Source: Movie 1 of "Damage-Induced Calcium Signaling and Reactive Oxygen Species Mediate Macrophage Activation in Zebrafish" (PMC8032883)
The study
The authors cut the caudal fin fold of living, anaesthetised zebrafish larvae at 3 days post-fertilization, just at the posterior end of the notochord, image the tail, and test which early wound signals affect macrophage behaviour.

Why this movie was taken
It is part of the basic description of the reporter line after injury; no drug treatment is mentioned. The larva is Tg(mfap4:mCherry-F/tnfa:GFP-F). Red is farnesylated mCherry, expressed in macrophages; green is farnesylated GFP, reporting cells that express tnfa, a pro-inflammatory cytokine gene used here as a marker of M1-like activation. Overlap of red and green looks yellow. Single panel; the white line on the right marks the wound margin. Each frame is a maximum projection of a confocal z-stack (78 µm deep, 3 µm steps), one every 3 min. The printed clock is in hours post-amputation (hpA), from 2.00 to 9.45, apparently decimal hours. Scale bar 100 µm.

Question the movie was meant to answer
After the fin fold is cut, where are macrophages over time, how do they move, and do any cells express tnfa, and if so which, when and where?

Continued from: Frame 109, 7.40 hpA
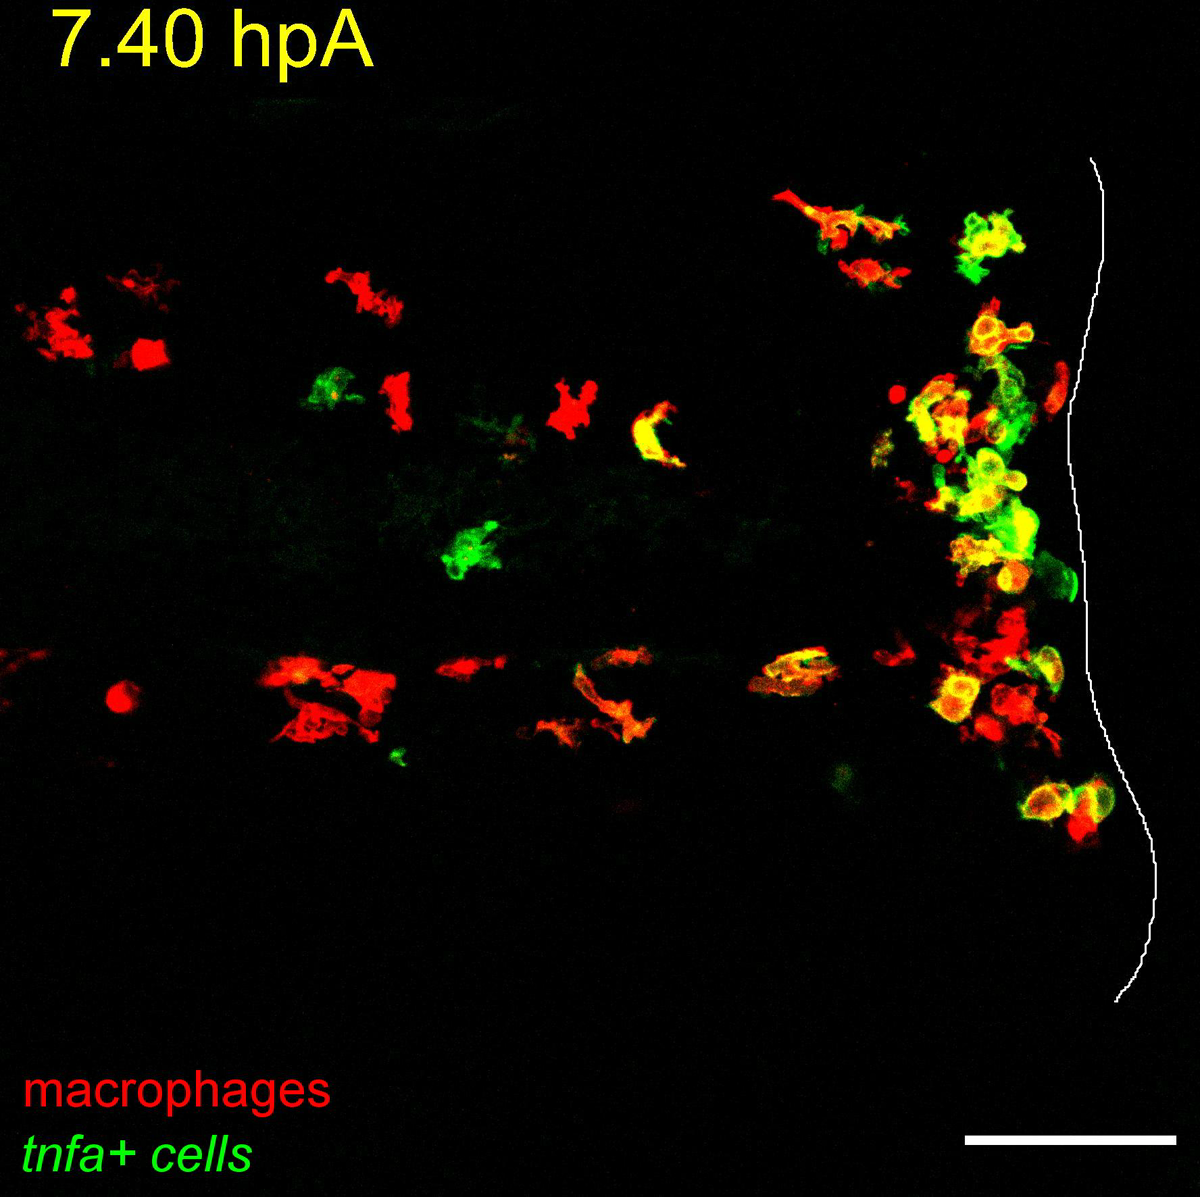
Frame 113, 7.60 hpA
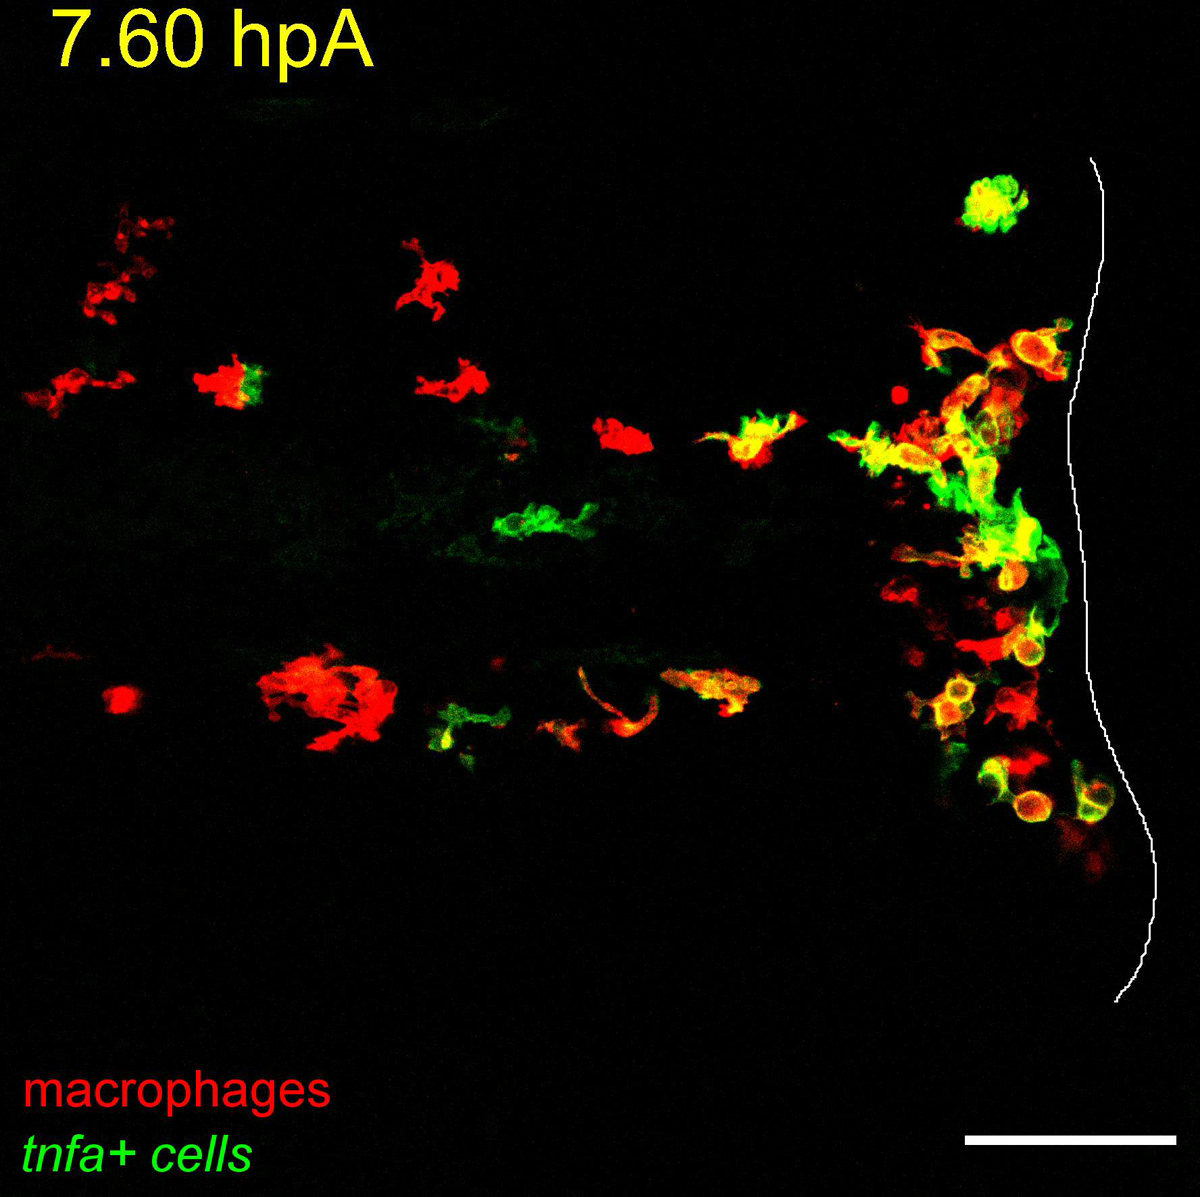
Recruitment still feeds the wound cluster. The dorsal pair turns toward the axis and crawls about 70–80 µm into the edge cluster in 12 min (roughly 6 µm/min); both carry at least weak GFP-F. A hollow double-positive macrophage there shifts about 20 µm closer to the cut. Behind them, another double-positive macrophage covers about 50 µm, outpacing its mCherry-only follower. As it nears, a GFP-F-bright cluster cell reaches anteriorly toward it, perhaps in response, covering a small speckled body that may be engulfed or merely hidden.

Farther forward, the GFP-F-rich dorsal cell crawls about 35 µm anteriorly and meets a macrophage without clear GFP-F coming the other way. The GFP-F-rich axial cell now moves about 35 µm posteriorly, so its earlier stationary reshaping was a pause.

Ventrally, the double-positive macrophage reverses again, retreating nearly 40 µm from the wound; its previous advance was not committed recruitment. Three mCherry-rich macrophages pack together, and a GFP-F cell nearby enlarges, probably by spreading or entering the imaged depth.

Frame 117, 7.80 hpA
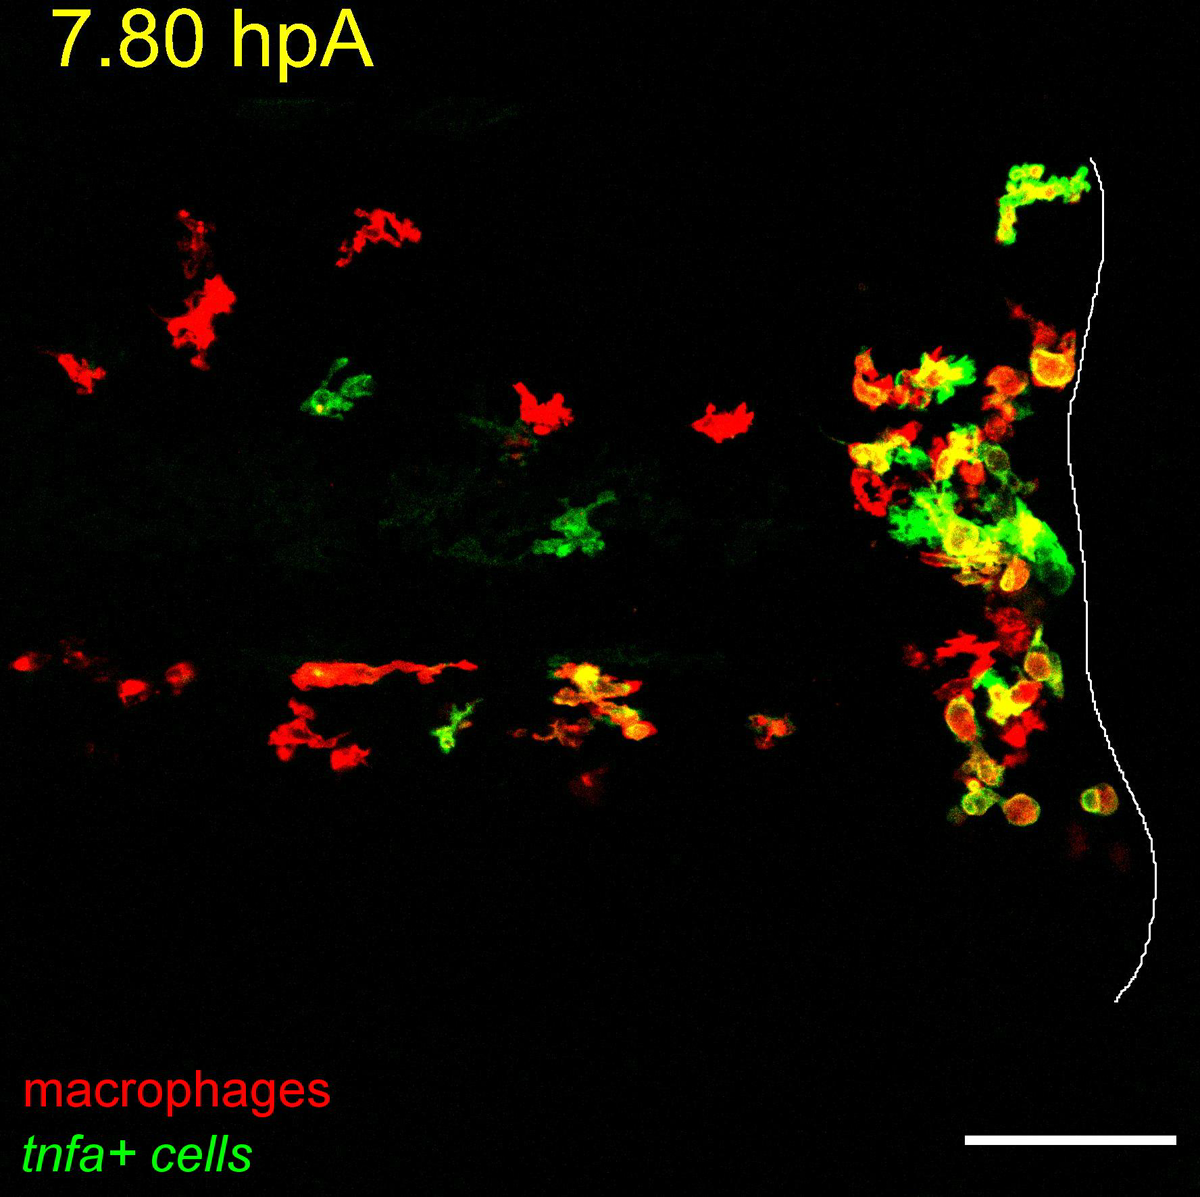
Recruitment continues while macrophages already at the wound make excursions in both directions. The dorsal double-positive macrophage crawls about 60 µm in 12 min (roughly 5 µm/min) and joins the edge cluster beside a hollow mCherry-rich one; two mCherry-only cells follow, each advancing about 45 µm. The cluster cell that had reached toward it retracts within 3 min, before contact, so that extension looks more like exploration than a response. It then moves dorsally over a small mCherry body that disappears from view, consistent with uptake or overlap.

A second resident backs about 45 µm from the cut, then begins to return. The isolated dorsal cell unrolls from a ruffled mass and extends almost to the margin.

Farther forward, the GFP-F-rich dorsal cell leaves its contact and turns posteriorly, making its retreat temporary. The ventral double-positive macrophage retreats about 60 µm more and overlaps a thin neighbour. The packed trio loosens, one stretching to about 85 µm along the axis. Local contacts and tissue structure probably keep overriding wound attraction, whatever the tnfa state.

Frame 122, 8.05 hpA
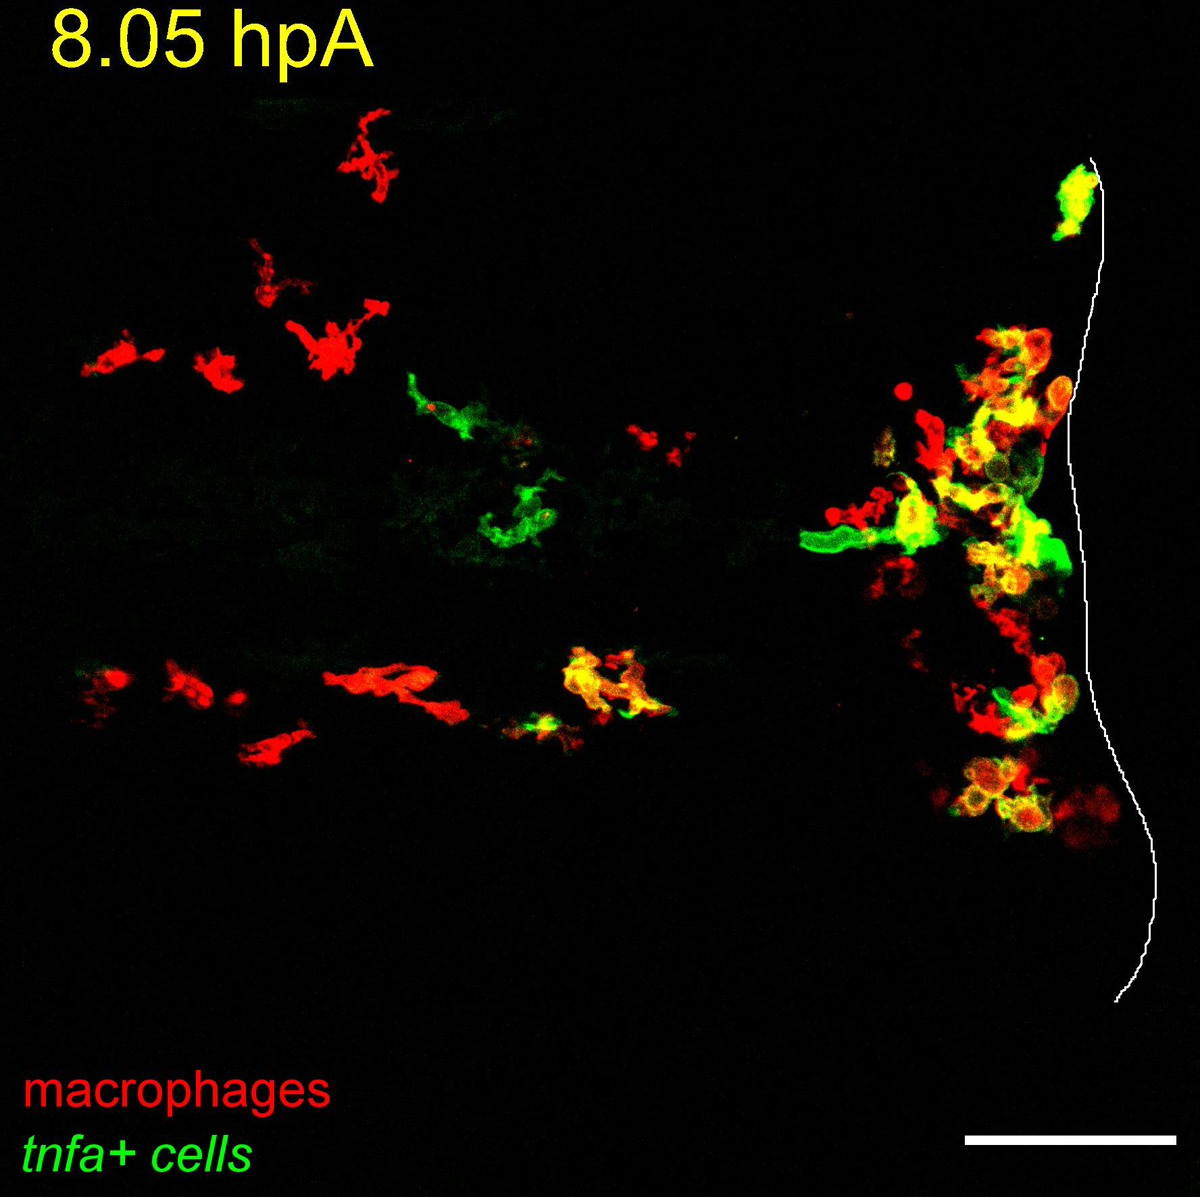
The wound cluster tightens dorsally as recruitment continues. The leading mCherry-only follower crawls about 100 µm in 15 min (roughly 6.5 µm/min) and reaches its anterior edge, while residents on that side shift toward the cut. The second advances about 50 µm but ends as small pieces, from thinning, leaving the imaged depth or fragmentation. The isolated dorsal macrophage compacts against the margin.

A straight GFP-F-rich rod does the opposite, its tip moving about 60 µm forward along the axis by 8.00 hpA, then drawing back by about 20 µm. Its rear overlaps the cluster, so it could be a probing process of a cell there or a separate elongated cell sliding along the axis beneath it; neither leaves the cluster.

As residents move away, a round mCherry body and a speckled one become visible near where similar bodies vanished, so those disappearances were probably overlap, not uptake.

Farther forward, the dorsal GFP-F-rich cell advances about 50 µm while the axial one reverses by about 25 µm. A ventral GFP-F cell apparently thins to a dotted strand, then brightens beside a neighbour, so dimming need not mean death or tnfa shutdown.

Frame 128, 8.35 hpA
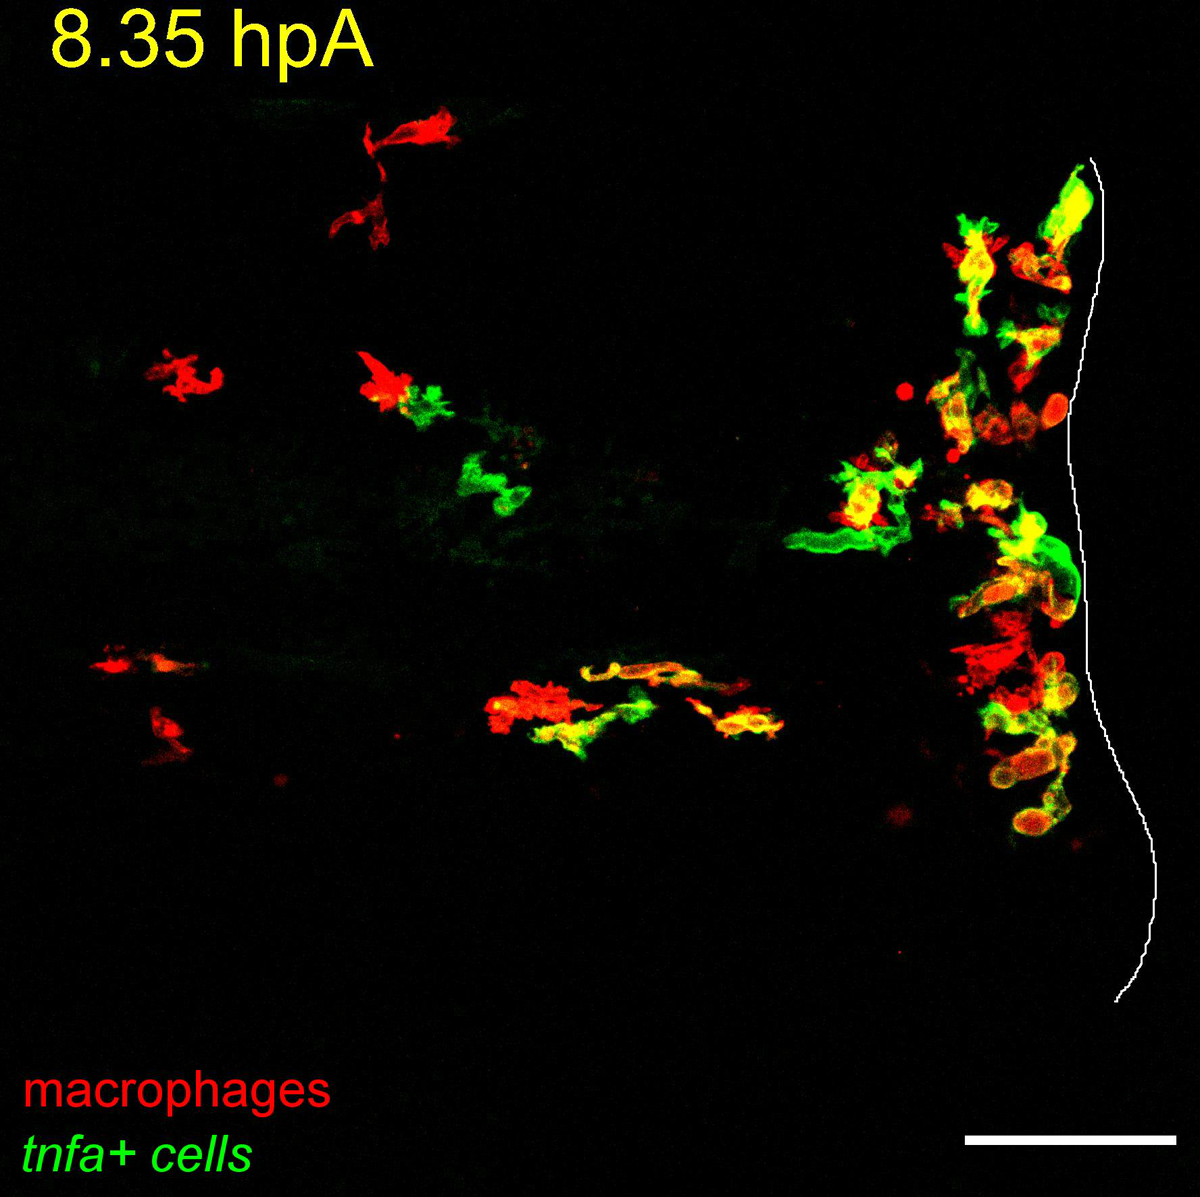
Retention at the wound now means redistribution along the cut. A double-positive macrophage leaves the cluster's anterior edge and crawls about 65 µm dorsally, roughly parallel to the margin (about 4 µm/min). A hollow, mCherry-rich one stretches along the edge and meets the isolated dorsal cell. The dorsal tightening was therefore brief; the cells probably follow cues along the whole wound.

The forward GFP-F-rich rod shortens and disappears into the cell mass, then a similar one, nearly 60 µm long, appears within 3 min. This could be renewed probing, although an overlapping cell shifting in depth could produce so fast a change.

Ventrally, the double-positive mass resolves into two cells: one stretches to about 75 µm along the axis while the other advances about 50 µm. An mCherry-only macrophage catches up behind, so movement toward the wound again spans reporter states.

The pieces of the second dorsal follower regather into one cell before fading, making thinning or depth loss likelier than fragmentation.

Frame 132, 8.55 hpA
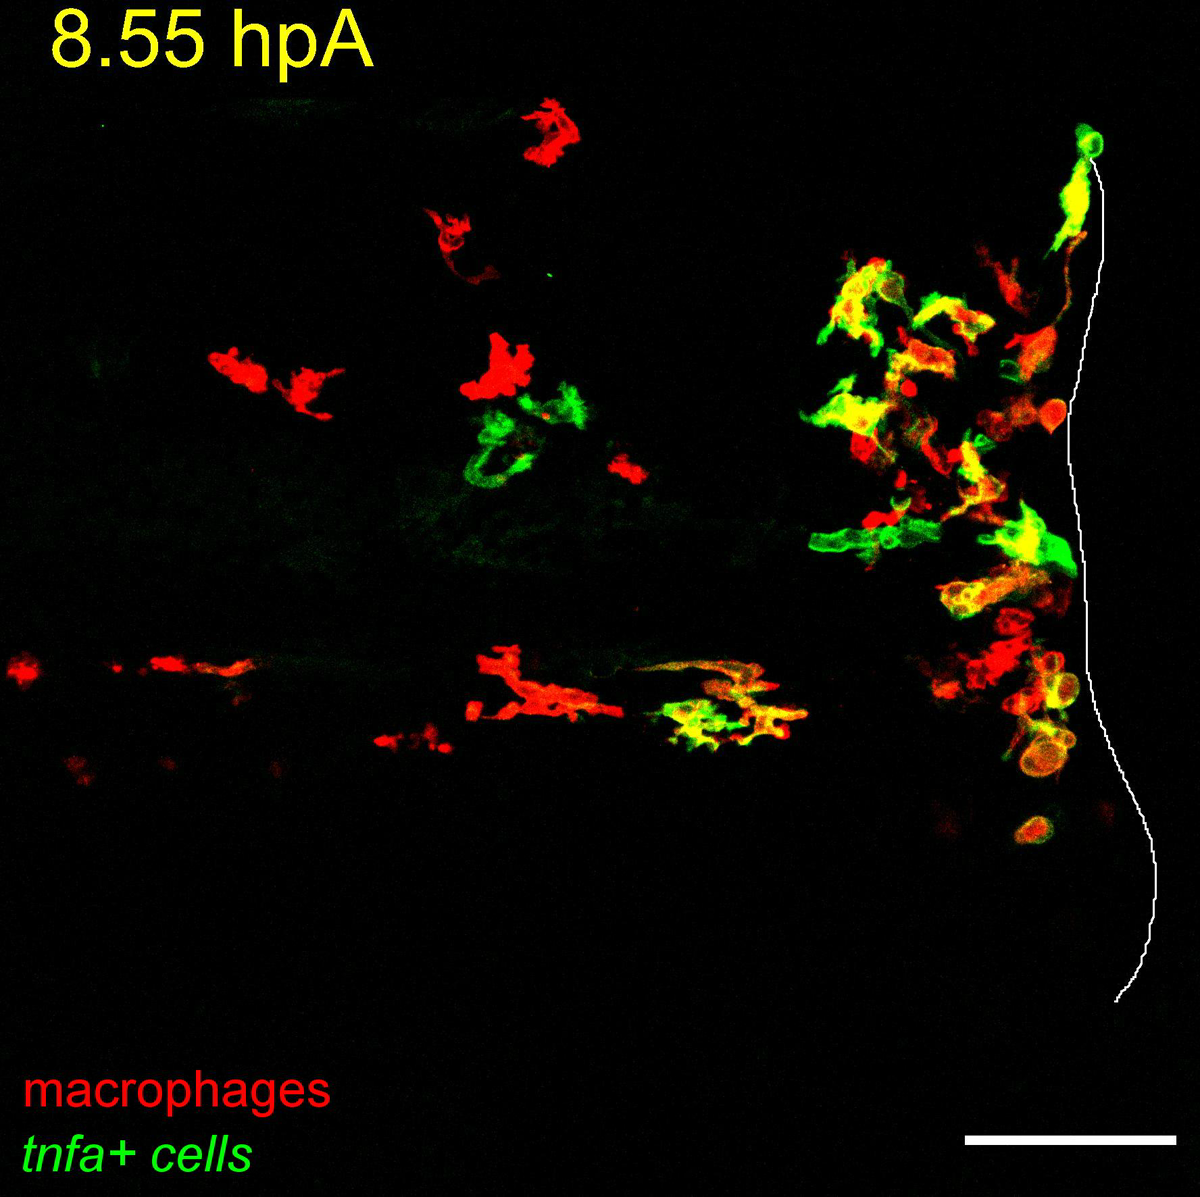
Some tnfa-expressing macrophages now move away from the cut while others keep arriving. The double-positive macrophage that had crawled dorsally turns anteriorly, covering about 50 µm in 12 min (roughly 4 µm/min) and ending some 100 µm from the margin. Another climbs about 40 µm into the dorsal fin fold, so the dorsal cluster loosens. They may be losing attraction to the wound or making another excursion. The GFP-F-rich rod stays near the axis as the cell above it moves off, so it is probably a separate cell.

At the edge, an mCherry-rich macrophage that had touched the dorsalmost GFP-F-bright cell apparently slides about 40 µm along the cut toward the axis, trailing a thin strand back to it. Adhesion at their contact probably holds this strand.

Farther forward, two dorsal mCherry-only macrophages shift about 40 and 20 µm toward the cut; a third covers about 55 µm, staying close to GFP-F-rich cells. Two more appear within 3–6 min, too fast for new reporter synthesis, so they probably entered the imaged depth. Ventrally, a trailing double-positive macrophage catches its leader and they bunch, slowing that advance.

